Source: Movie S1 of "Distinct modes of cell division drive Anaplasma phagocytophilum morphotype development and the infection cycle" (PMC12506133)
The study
A. phagocytophilum is a bacterium that lives in a vacuole inside host cells. Two forms were known beforehand: a replicative, non-infectious reticulate cell (about 1-2 µm) and an infectious, non-replicating dense-cored form (about 0.5 µm). The authors infect cultured cells synchronously and follow bacterial development with live imaging, electron microscopy, immunolabelling and drug treatments.

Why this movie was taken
It is one of four live-cell movies made to follow individual bacterial vacuoles over time. The cells are RF/6A rhesus macaque choroidal endothelial cells, which are flat, infected with strain NCH-1; no inhibitor treatment is described for this movie. Single panel, transmitted-light phase, 40X, no fluorescent marker, kept at 37°C with 5% CO2. Images were taken every 5 min, stated as 16 to 35 h post-infection for the set; this file has 192 frames (about 16 h at that interval), so its exact start and end are unsure. No clock or scale bar is visible in the frames supplied.

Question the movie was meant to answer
Does the appearance of individual bacterial vacuoles change during this period of infection, and if so how and when?

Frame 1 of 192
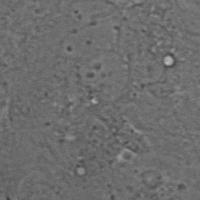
The flat endothelial cells here are hosts for *Anaplasma*, an obligate intracellular bacterium that lives in a membrane-bound vacuole. From other work, a dense-cored form enters, converts to a reticulate cell and divides by binary fission. The vacuole avoids lysosomes and draws membrane and nutrients, including cholesterol, from host trafficking routes such as the Golgi and recycling endosomes. Later, reticulate cells convert back to dense-cored forms, which leave to infect new cells. Because entry was synchronised, a change in a vacuole's appearance over the coming hours can be set against this cycle. Phase contrast reports differences in refractive index, so it can show how packed or fluid a vacuole's contents are, but cannot by itself identify the bacterial form.

At the start, the host cells look spread and intact. A large, smooth oval nucleus holds several dense nucleoli, a second probable nucleus lies beside it, and organelle-rich granular cytoplasm surrounds them. No large, clearly bacteria-filled vacuole stands out, so any vacuoles are probably still small or hard to distinguish from organelles. The sharply refractile sphere near the second nucleus, a smaller one in the cytoplasm below and a bright-rimmed body with a denser centre are candidates, but lipid droplets, endosomes or debris could look the same.

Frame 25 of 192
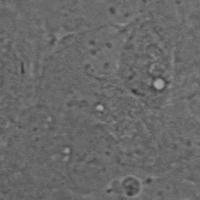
The host cells stay spread and keep remodelling their cytoplasm over these roughly two hours, while a granular compartment becomes easier to see beside the second nucleus. There, at least one small rounded outline with uneven contents now lies just above the refractile sphere. It fits a young vacuole whose bacteria are dividing, but it is clear only at the end, so a change of focus or clustered host organelles could also explain it.

The sphere moves largely with the whole layer and stays uniform, with no growth beyond focus flicker. Smooth, homogeneous contents suit a lipid droplet or fluid-filled compartment better than packed bacteria. The smaller spheres in the cytoplasm below settle into a close pair and move together, probably carried by cytoplasmic flow or motors.

The bright-rimmed body seen at the start breaks up within about 15 to 20 minutes. A separate round, mottled body, already faintly present beside it, drifts in to where it lay and then away from the perinuclear cytoplasm. Its mobility makes a loose cell or fragment lying on the layer more likely than a vacuole.

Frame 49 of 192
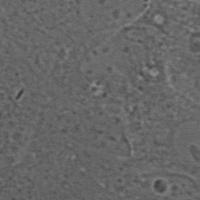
A granule-filled vacuole becomes visible beside the first nucleus and holds its form for at least 75 minutes, the strongest bacterial candidate so far. Faint patches at the site give way within 10 to 15 minutes to a sharply bounded round body containing several separate dark granules. The granules change arrangement from one view to the next, and one stands out darker over the last half hour. Reticulate cells loosely packed in fluid would look like this and could jostle in this way, and vacuoles of the same appearance last for hours in the study's other infected cultures. Its diameter rises by about a tenth, so growth is slight at most. It appeared too fast for bacterial division alone, so it probably moved into focus or gained contrast as its lumen filled with fluid. Without a bacterial marker, an autophagic body is not excluded. Its looser outline at the end coincides with lower contrast throughout and does not establish release.

Beside the second nucleus, the refractile sphere gains a paler, closely apposed neighbour and later looks uneven. This weakens the earlier lipid-droplet reading, although shifting focus could contribute; contact between compartments is possible, but fusion is not shown. Cell borders meanwhile keep shifting, and nucleoli persist, so the hosts appear intact.

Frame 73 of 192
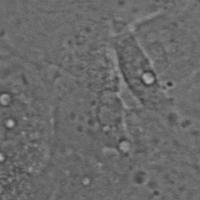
The granule-filled vacuole abruptly loses its granules, the clearest change in a vacuole so far. For the first 20 minutes it stays sharply bounded with separate granules, so the earlier loosening was only focus. It then dims to a smudge, and within the next five minutes neither outline nor granules can be found. The sharp views 20 to 25 minutes later, in which nearby nucleoli and cell edges are crisp, show only irregular refractile patches at the site. A smooth, even-textured round body of nearly the same size then lies there for most of the next hour in both focal planes. Emptying or collapse of the vacuole, with resealing or replacement by a smooth compartment, fits best; conversion to bacteria too small to resolve would also erase granules. Phase contrast cannot show where the bacteria went. In a companion infected culture, a granular vacuole likewise vanishes within five minutes while its neighbour stays sharp. A larger faint oval outline appears just below late on and may be a second compartment.

The refractile sphere is again round and uniform, with no clear growth, so its unevenness was probably focus. A larger, paler smooth sphere comes into view in the cytoplasm below.

The endothelial layer is rearranging: a granular, sphere-rich cell region appears at one side, and neighbouring borders sharpen around a pale wedge, probably through edge retraction or overlap. Nothing shows host lysis.

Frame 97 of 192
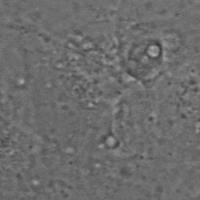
The cell or thick perinuclear region carrying the refractile sphere shortens and rounds up over about two hours. The spindle-shaped body keeps its long axis at first, then its tapered end draws in and its straight edge bends into an arc, leaving a compact, dark-bordered body. Loss of adhesion with actomyosin contraction is the probable cause; mitotic entry or early injury is possible, but neither condensed chromosomes nor blebbing is evident. The pale wedge beside it closes early, so it was a transient gap or overlap between neighbours.

The sphere travels with this body, so it is probably inside it or firmly attached. It remains smooth and about the same size, with a small paler body next to it at the end; this still gives no sign of bacterial growth or release.

Beside the rounding cell, the cytoplasm becomes coarser, with several refractile bodies that could be vesicles or crowded organelles. The smooth body that took the place of the granular vacuole can no longer be followed, so its fate is unknown. On the other side of the rounding cell, groups of separate dark granules appear, at one point five or six within a pale round patch. They resemble the earlier vacuole's contents, but nucleoli or dark organelles would look similar.

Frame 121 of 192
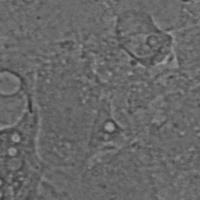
Two large, smooth-walled compartments come into view beside the first cell's territory in the last 40 minutes or so, with small spheres and granular cytoplasm behind them. That region probably spreads or migrates inward behind the smooth, curved margin now seen. Their even contents suggest fluid, as in swollen endosomes or macropinosomes, although openings between cells could look the same; no packed granules show. A small smooth body nearby first doubles in diameter over about an hour, then vanishes within five minutes while its surroundings stay in focus. It was therefore probably a fluid space or opening that closed, and not the source of the later compartments.

A round, finely mottled body, about as large as the earlier granular vacuole, is pressed against the rounded cell for roughly 40 minutes before it is lost from view there. It could be a vacuole in the adjacent cell with smaller or denser contents, or a membrane fragment.

The rounded cell spreads again into an angular body, pulled out at its corners toward neighbours, so it has regained or kept tension-bearing adhesions. This argues against the mitotic entry or early injury considered earlier. Its refractile sphere fades to a dark-rimmed ring at similar size, which focus could explain and which does not show content loss. The lower sphere stays smooth beside a shifting cell border.

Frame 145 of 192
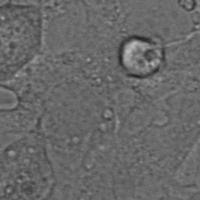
The cell carrying the dark-rimmed compartment rounds up again, more strongly than before, so its re-spreading was temporary. Over about two hours its corners draw in, its border thickens and its interior brightens as it gains height. One thin strand stays attached, probably a retraction fibre, which favours active contraction with weakening adhesion. The earlier argument against mitosis or injury therefore no longer holds, although there is still no chromosome plate, blebbing or lysis.

The compartment inside becomes darker but not clearly larger, and a second dark spot and bright granules appear beside it by the end. Bacteria in a vacuole could look like this, but so could organelles crowded by rounding, and the added thickness itself alters phase contrast.

The two large smooth compartments change shape, one becoming a narrow tongue and the other losing its arc, as a granular cell moves in above. They may be gaps between cells rather than the swollen endosomes suggested earlier.

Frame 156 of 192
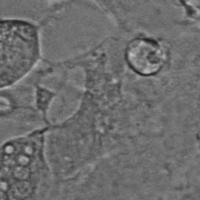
The endothelial sheet is now pulling apart between the first cell's territory and its granular neighbours. Smooth pale areas widen over the last 20 minutes or so, crossed by thin strands and a small triangular island of cytoplasm. Contracting cells that stay tethered at a few adhesions would produce this, and it strengthens the reading of such areas as gaps rather than swollen endosomes, though very thin lamellae remain possible.

The rounded cell stays round for the whole interval without a chromosome plate or cleavage furrow, which makes mitosis less likely and persistent loss of adhesion or stress more likely. Its dark compartment remains at one side, with no sign of growth or release.

The granular cell below the gaps shows several smooth spheres and, beneath them, rounder bodies with mottled contents. The latter are now the better candidates for bacterial vacuoles, and the spheres suit lipid droplets or fluid-filled compartments. Both sharpen, fade and return with focus, so their apparent increase need not be new growth.

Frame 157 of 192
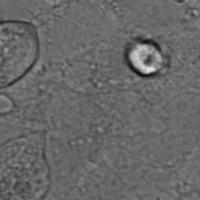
The cells probably did little in these five minutes. The gap edges, the strands and the triangular island of cytoplasm all fade at once, while the margin of the large granular cell turns from bright-edged to dark in nearly the same place. A change of focal plane explains this better than the sheet resealing, so the gaps cannot be called closed.

The rounded cell keeps its position and approximate size, still without a furrow or lysis. Its brighter interior and heavier border fit a tall, weakly attached cell acting as a lens beside flat neighbours. Its dark compartment now looks smaller, single and more central, but a different optical section could do this, so neither movement nor shrinkage is established.

In the lower granular cell, the smooth spheres give way to finely mottled cytoplasm within a largely preserved outline. That is not evidence of bacterial release or vacuole collapse, and the mottled bodies proposed as vacuoles can no longer be separated from host organelles.

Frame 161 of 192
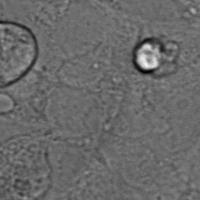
The rounded cell starts pushing out its surface on the side facing away from the large granular cell. Small bumps there grow over 15 to 20 minutes into two pale, thin-walled lobes, while the bright cell body becomes narrower, so cytoplasm or fluid is probably moving into them. Pressure-driven blebs would look like this, and the earlier statement that blebbing is absent no longer holds. In other cells, ordinary blebs retract within minutes, so lobes that appear to persist suggest either early injury or renewed spreading. The lobes show no packed granules, and the dark compartment breaks into faint patches as focus and cell shape change, so bacterial release is not shown.

The large granular cell loses its angular corner and takes on a smooth arc, probably as local adhesions let go. Strands and borders reappear across the pale area, supporting a focus change earlier. In the lower granular cell, a cluster of dark granules stays in place, a possible vacuole but not separable from host organelles.

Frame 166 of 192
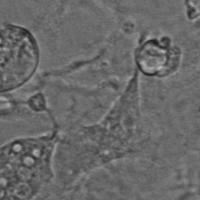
The flat cell next to the rounded one is pulling in its margins. Within about 15 minutes, its broad granular strip narrows to a wedge that points at the rounded cell, with a sharp edge facing the gap. Contraction against a few remaining adhesions would do this, though it could also be migrating or be pulled by its neighbour. The triangular island of cytoplasm shortens into a compact body and its upper extension is no longer visible, so a tether has probably let go while the others hold. Focus jumps back and forth, but these differences persist between similarly focused views.

The rounded cell keeps its lobes for the whole 25 minutes and carries a small dark bud, which makes quickly retracting blebs less likely and favours injury or renewed spreading. Its sudden loss of brightness is focus, not lysis.

In the lower granular cell, the smooth spheres hold their arrangement. A round, mottled body appears about where the dark granule cluster lay, so both may be one compartment at different depths, still a candidate vacuole without visible release.

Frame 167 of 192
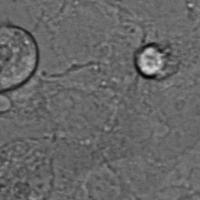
The cells probably did little in these five minutes. The flat wedge-shaped cell, the triangular island with its tethers and the smooth spheres in the lower granular cell all fade together, which fits a focus shift better than retraction, detachment or loss of contents. The rounded cell and the large granular cell keep strong borders in this plane, so both are probably thick and weakly spread, with the granular cell's smooth arc suggesting that it too is rounding.

The rounded cell still has a thin lobe outline on its far side, so the protrusion has not clearly retracted. Its small bud is no longer distinct, and neither its loss nor lysis can be claimed.

In the lower granular cell, a dark granular cluster returns where the mottled body lay. This supports the idea that both are one compartment at different depths. It remains a candidate bacterial vacuole, with no developmental change or release shown.

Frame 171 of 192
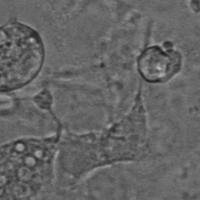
The wedge-shaped flat cell is still pulling back from the rounded cell but stays tethered to it. Over the last ten minutes its tip thins and the link lengthens into a fine thread, as expected when a contracting margin draws out its last adhesion. The triangular island and its strands persist, confirming that their earlier fading was focus.

The large granular cell's smooth edge advances slowly into the gap in both focal planes, so the cell is probably shifting or swelling while rounded. As more of it comes into view, a small round, dark-rimmed compartment shows inside it in the higher focal plane. It could be a vacuole or part of the nucleus; its contents look nearly even.

The rounded cell keeps its broad lobe, and its bud was not lost: it is now rounder and more set off from the surface. Such lasting protrusions favour injury over ordinary blebbing, though neither detachment nor lysis is visible.

In the lower granular cell, the candidate vacuole alternates between dark cluster and mottled body as focus alternates, strengthening the one-compartment reading. It shows no clear growth, maturation or release.

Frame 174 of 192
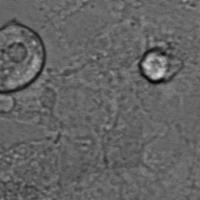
The large granular cell's round, dark-rimmed compartment is enlarging. It was already visible at the previous higher-plane view, and its diameter is now about a fifth greater, with a rim that is sharp in all three views. Swelling of a vacuole by fluid entry or membrane delivery would do this, and a bacterial vacuole is possible, but no packed granules are resolved inside. A spherical compartment shifting through focus could contribute.

The wedge-shaped cell keeps retracting: its tip draws away and the thread to the rounded cell lengthens before both fade with focus, so whether the link broke is unknown. The triangular island rounds into a teardrop while still fairly sharp, suggesting that tension on its side tether has dropped.

The rounded cell keeps its thin-walled lobe, now more pointed, without visible lysis. The lower granular cell's candidate vacuole and spheres blur together with its cytoplasm, so no maturation or release can be read.

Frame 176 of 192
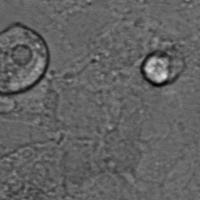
The large granular cell's round compartment persists at several depths, so it is a real structure inside this thick cell, and it is slightly larger again. Its diameter is about a quarter greater than half an hour earlier, and the same in the middle view as in the views either side, so depth alone does not explain the growth. Its contents look mottled with dark granules in the middle view and fairly even before and after. Packed bacteria could be resolved in only one plane, but overlying organelles would also fit. A nucleus would not be expected to enlarge this quickly, which favours a swelling vacuole. No release shows. The cell's slight advance is largely shared by its neighbours, so it is probably field drift.

In the one view that catches the flat cells sharply, the wedge-shaped cell ends in a blunt tip with no visible thread to the rounded cell. The link may have broken, although the cell's concave lower edge and a remaining side fibre suggest it is still under tension. The triangular island remains a stalked teardrop. The lower granular cell's smooth spheres reappear, so their blurring was not loss.

The rounded cell's lobe becomes less pointed but persists, without visible lysis.

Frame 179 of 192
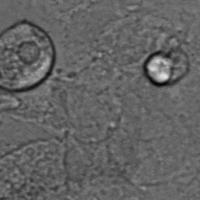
The large granular cell's compartment keeps swelling, by about a tenth in diameter over these 15 minutes, while its dark rim stays crisp and its contents look fairly even. Steady enlargement in similarly focused views points to a vacuole gaining fluid or membrane. The mottling seen earlier was probably overlying organelles or focus, and no bacteria are resolved inside, so it could be a bacterial vacuole or a fluid-filled one.

The cell itself probably creeps a little toward the gap while staying thick and rounded. Its smooth edge and the compartment shift together, somewhat farther than the rounded cell and the flat-cell landmarks, so field drift, favoured in the last note, probably explains only part of the advance. Small bodies just outside its edge keep pace with it, as tethers or membrane fragments would.

The rounded cell retains its broad lobe, now crossed by faint strands, and a small ringed body becomes clear above it. This could be the earlier bud or a new bleb; lysis is not visible.

A curved outline emerges in the flat layer, either a cell margin or a nucleus coming into focus. The lower granular cell stays mottled and intact.

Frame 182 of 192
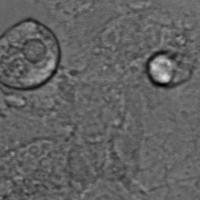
The large granular cell keeps creeping toward the gap as a thick, rounded cell, and its round compartment goes on swelling, to nearly one and a half times its diameter of an hour earlier. Its contents are finely grainy and its rim remains sharp. This pace is faster than bacterial division alone would be expected to give, so fluid entry or membrane fusion probably contributes. Beside it, a rounded cluster of dark granules becomes clearer, which fits packed bacteria but also crowded organelles; a boundary membrane is not resolved.

Flat-cell landmarks drift the same way as the cell, so field drift is part of its shift, but it also closes some of the space to the small bodies outside its edge. This corrects the last note: they are probably fixed to the layer rather than carried along.

The rounded cell's lobe turns from a smooth arc into an angular one, as if its thin wall were sagging or pulled at a corner. The ringed body above moves steadily away and turns granular, so it is only loosely tethered or is a separate fragment. The bright cell body stays intact.

The triangular island briefly sharpens, still stalked, and the lower cell's smooth spheres blur and return, so neither was lost. No release from a vacuole is visible.

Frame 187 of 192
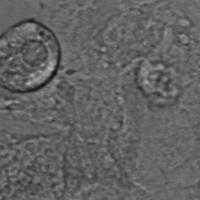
The rounded cell probably dies here, losing the integrity of its plasma membrane. Over the first 15 minutes its bright body is hollowed into a crescent on the lobe side, where the lobe becomes granular. Then, within five minutes, the high refractility and heavy border collapse, leaving a low-contrast, granular body edged with small blebs. The large granular cell keeps its dark margin throughout, so focus alone is an unlikely cause, unlike the earlier dimming. Escape of dense cytoplasm and entry of medium would erase contrast this fast; abrupt flattening is less likely given the ragged blebs. This supports the earlier injury reading of the lasting lobe. Host lysis could free bacteria, but no morula is resolved in this cell and the granules cannot be identified, so neither infection as the cause nor bacterial release is shown.

The large granular cell's compartment reaches about 1.6 times the diameter it had 85 minutes earlier, roughly a fourfold volume if it is a sphere, and looks grainier as it swells. Its rim remains complete, so it has not opened. Two small dark bodies sharpen near the cell's margin, while the neighbouring granule cluster becomes less distinct, so its candidacy gains no support.

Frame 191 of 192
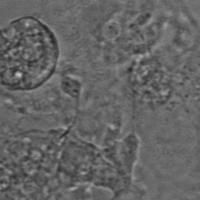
The rounded cell stays collapsed, which supports membrane failure, and its debris now spreads. Small dark granules lie beyond its outer side in the last two views but are much sparser in a similarly focused view 10 to 15 minutes earlier. Cytoplasm or organelles escaping from the dead cell would explain them. Freed bacteria are possible but cannot be identified here.

The large granular cell has stopped advancing, and its compartment has stopped swelling clearly: in the one higher-plane view it has about the size reached before. In the lower plane its rim is too faint to measure and grainy cytoplasm overlies it, so neither rupture nor emptying is shown.

The small stalked island edges away from that cell and its stalk bends, probably as residual tension shifts. A fine thread again joins the wedge-shaped cell's tip to the collapsed cell, so the link earlier thought possibly broken seems to survive, perhaps as a retraction fibre.

Above the dead cell, a round, thick-rimmed body with one or two dark granules sharpens in the flat layer. A faint outline marked this place well before the lysis, so it is unlikely to be debris from the dead cell and is a candidate vacuole with few resolved bacteria. An elongated dark granular body beside it could be a vacuole or debris. No developmental change is established in either.

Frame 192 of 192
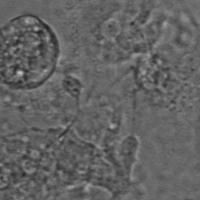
The dead cell's remnant draws together in this last five minutes. Its granular body becomes shorter and more compact, pulling in from the lower, outer side, where dark granules stay scattered over the layer. Residual cytoskeletal tension or settling of unsupported cytoplasm could do this, although a small focus change contributes. The thread to the wedge-shaped cell persists and other fine strands fan from the remnant, which supports retraction fibres still anchoring it. A small smooth vesicle at its lower edge is probably a bleb. The granules could be organelles or bacteria.

The wedge-shaped cell's tip looks rounder, perhaps through lower tension. The large granular cell holds its edge, but its swollen compartment is not resolved in this lower plane, so its final state is unknown. Above the remnant, the ringed body persists with a weaker granule, and the elongated dark body breaks up visually, so the first remains a candidate vacuole and the second gains no support.

The vacuole changes seen in this cell layer are therefore early loss of granules from one vacuole and late swelling of another compartment. Host rounding and death are plain too, but which bacterial form was present is not reported.

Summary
*Anaplasma* replicates in a membrane-bound vacuole inside these endothelial cells and, from other work, later converts to infectious forms that leave. Times run from the first frame. At the start the cells were flat and intact, with no obvious bacteria-filled vacuole. A sharply bounded vacuole with separate dark granules appeared beside a nucleus by 2.8 h (frame 34) and lasted to about 4.4 h (frame 54). It then lost its outline and granules within minutes, and a smooth body of similar size occupied the site from 5 h (frame 61) to nearly 6 h. One cell rounded by 8 h, had spread again by 10 h (frame 121), then rounded strongly by 12 h. From about 12.5 h the sheet opened into gaps crossed by tethers, probably through contraction against failing adhesions. The rounded cell formed lasting lobes by about 13.3 h (frame 161). Its refractility collapsed within five minutes at about 15.4 h (frames 185-186), probably as its membrane failed, leaving a granular remnant and scattered granules (frame 192). A large granular neighbour stayed intact while a round compartment inside it swelled to about 1.6 times its diameter (frames 170-187).

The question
Yes, the appearance of at least one vacuole changed: the granular one lost its granules at about 4.5 h (frames 54-56) and was replaced by a smooth body by 5 h. Sharp views before and after agree, so this is not focus. If filming began at 16 h, that is about 20.5 to 21 h after infection, earlier than the usual 24 to 32 h for conversion and 28 to 36 h for release [PMC6431796], but the start is uncertain. In the companion movies granular vacuoles enlarge over hours, and one vanishes within five minutes. The late swelling in the granular cell (frames 168-187) is a second change, but bacteria were not resolved there. In the lower granular cell, the mottled and dark looks of a candidate tracked focus (frames 166-171). Unmarked phase contrast cannot show which bacterial form is present or where the bacteria went.

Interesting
First, the granular vacuole cleared within minutes in a host that showed no lysis. It could have emptied, collapsed or held bacteria too small to resolve. Confidence in the change is high, in its cause low. Imaging fluorescent bacteria with a vacuole-membrane marker and a dye for extracellular bacteria would separate these.

Second, a compartment swelled steadily, roughly fourfold in volume if spherical, in 85 minutes. Fluid entry or membrane delivery into a bacterial vacuole is possible, but so is a host vacuole. Confidence is fairly high for swelling, low for infection. A bacterial stain with a fluid-phase tracer, in z-stacks, would test it.

Third, one host cell rounded, respread, rounded again and probably lysed after carrying a lobe for about two hours, while neighbours retracted. Infection stress, imaging damage or ordinary turnover could cause this. Confidence in death is fairly high, in cause low. Matched uninfected cells imaged with a membrane-impermeant DNA dye and a caspase reporter would separate these.

